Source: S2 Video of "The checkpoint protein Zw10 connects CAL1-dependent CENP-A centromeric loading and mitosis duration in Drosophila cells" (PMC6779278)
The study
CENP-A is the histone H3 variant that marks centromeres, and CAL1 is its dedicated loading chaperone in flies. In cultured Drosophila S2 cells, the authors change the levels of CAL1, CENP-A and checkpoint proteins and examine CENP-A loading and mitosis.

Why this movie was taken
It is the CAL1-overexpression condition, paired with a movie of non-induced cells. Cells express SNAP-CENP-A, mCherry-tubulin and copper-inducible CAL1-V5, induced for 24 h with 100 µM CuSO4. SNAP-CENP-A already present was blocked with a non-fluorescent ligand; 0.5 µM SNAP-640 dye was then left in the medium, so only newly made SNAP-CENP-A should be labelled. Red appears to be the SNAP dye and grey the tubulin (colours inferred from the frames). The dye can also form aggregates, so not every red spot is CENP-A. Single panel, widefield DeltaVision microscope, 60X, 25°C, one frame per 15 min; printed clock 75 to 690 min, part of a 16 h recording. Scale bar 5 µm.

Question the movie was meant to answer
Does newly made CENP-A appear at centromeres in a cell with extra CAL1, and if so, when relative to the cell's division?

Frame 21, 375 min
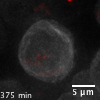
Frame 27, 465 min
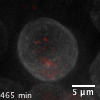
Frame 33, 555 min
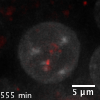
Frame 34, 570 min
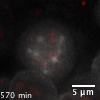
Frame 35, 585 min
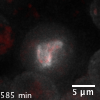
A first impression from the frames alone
New SNAP-CENP-A collects in nuclear foci in probable G2, before any aster. Compact foci recur from 375 min, are convincing at 435-465 min and brighten until 510 min, while asters appear only at 540 min. Dots associated with spindle bundles at 585 min, and two dye groups after division, support centromeric identity. In other work S2 cells first show new CENP-A in metaphase, so G2 loading in a CAL1-induced cell suggests that chaperone supply normally limits timing. This is one cell, and focus or incomplete blocking could contribute.

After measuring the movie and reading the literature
Extra chaperone, early CENP-A loading: authors' own result
In one fly cell with extra CAL1, newly made CENP-A appears to gather in nuclear spots more than two hours before the division machinery appears, which is a result the paper itself reports, counts and illustrates with what is evidently this same cell.

Fly S2 cells normally show new CENP-A at centromeres from metaphase. This movie asks whether extra CAL1 lets it appear earlier. In the one cell filmed it does, and the paper says so.

What cannot be tested comes first. The movie has no centromere marker, no S-phase marker, no z-stack and no block-only control. Centromere identity is therefore inferred, and G2 is only a guess from timing.

The observation itself holds. Two or more compact foci in tubulin-poor surroundings are present in 8 of 11 frames from 375 to 525 min and in none of 13 frames from 75 to 255 min. Asters are first seen at 540 min. Integrated signal of the brightest focus rises from 615 at 375 min to 1412 at 510 and 1894 at 555, with a dip to 487 at 435. Dots then lie in the spindle mass, form two polar groups and end as foci in both daughters. That inheritance is the movie's best evidence for centromeres over dye aggregates.

Several measurements weaken the timing. Three of the 11 frames have only one qualifying focus, a dim spot is present from 300 min, and the red display is clipped at zero, so onset is only an upper bound. Some later foci overlap tubulin-rich areas, and one compact spot lies in the cytoplasm.

The non-induced movie, also one cell, gave two or more such foci in 0 of 27 pre-mitotic frames, but this is weak: single compact spots passed in 11 frames, and the rule also missed its daughters' foci, which are visible by eye. The contrast with controls rests on the paper's counts, not on this pair of movies.

Those counts settle originality. A results section carries the finding; Fig 2C shows evidently this cell with foci at 495 min; Fig 2D scores signal before mitosis in 114 of 371 positive induced cells against 0 of 167 controls. S1C Fig gives the block-only and co-localisation controls, and S1B Fig an independent MG132 test. The same table limits the claim: most induced cells were first scored in mitosis or later, so early loading is a minority outcome.

The interpretation is partly supported. Loading before mitosis under excess CAL1 is backed by the paper. G2, and CAL1 supply as the normal timer, are untested: excess being sufficient does not show that supply is naturally limiting. Earlier work gives 0 of 37 prophases positive with normal CAL1, but leaves a slightly earlier start open. Nothing is left as new, and interest is low.

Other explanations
(a) Dye aggregates or vesicles: about 0.05 for the group of foci, because they end as foci in both daughters; higher for any single spot, since single compact spots also pass the filter in 11 of 27 control frames. (b) Incomplete block: about 0.04; no foci to 255 min, although display clipping weakens this, and S1C Fig shows no signal after block. (c) Focus or display threshold sets the apparent onset and part of the rise: about 0.3 as a contributor; does not remove foci before asters. (d) Some control cells also load before mitosis but below detection: about 0.15; display was adjusted separately by condition, the authors admit live insensitivity, and S1B Fig has 10% uninduced positives. (e) Interphase foci are CAL1-bound or nucleolar CENP-A not yet in chromatin: about 0.1; untested, no extraction.

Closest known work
PMC6779278 (source, opened, passages and figures): same result and evidently same cell, with population counts; only the label G2 is added by the first reader, and it is untested. So nothing is left as new. PMC3093364 (opened, passages): nearest other paper; with normal CAL1, new SNAP-CID in S2 cells is first seen in metaphase (67% of 55 metaphases, 0% of 37 prophases at 1 h), 2% of interphase cells, block 97% efficient; authors cannot exclude a start in G2 or prophase and cite reported G2 deposition in Kc167 cells. It differs in having no CAL1 excess in the passages read. PMC3531500, PMC4852514, PMC7110144, PMC12296988: openings in search lists only, not opened.

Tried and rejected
Fixed image-position artefact: rejected in the main movie (at most 6 of 42 frames at any position); the same test does find one in S1, at x,y about 42,42 in 21 of 35 frames, so some faint S1 red may be stationary debris or a bright pixel. Spot score alone as a control comparison: rejected, because S1 dye blobs score 13-141 and overlap or exceed the induced foci; adding size and local tubulin separates the two cells before mitosis but fails its positive check in S1 daughters. Searches for chaperone-excess loading found no closer fly paper.

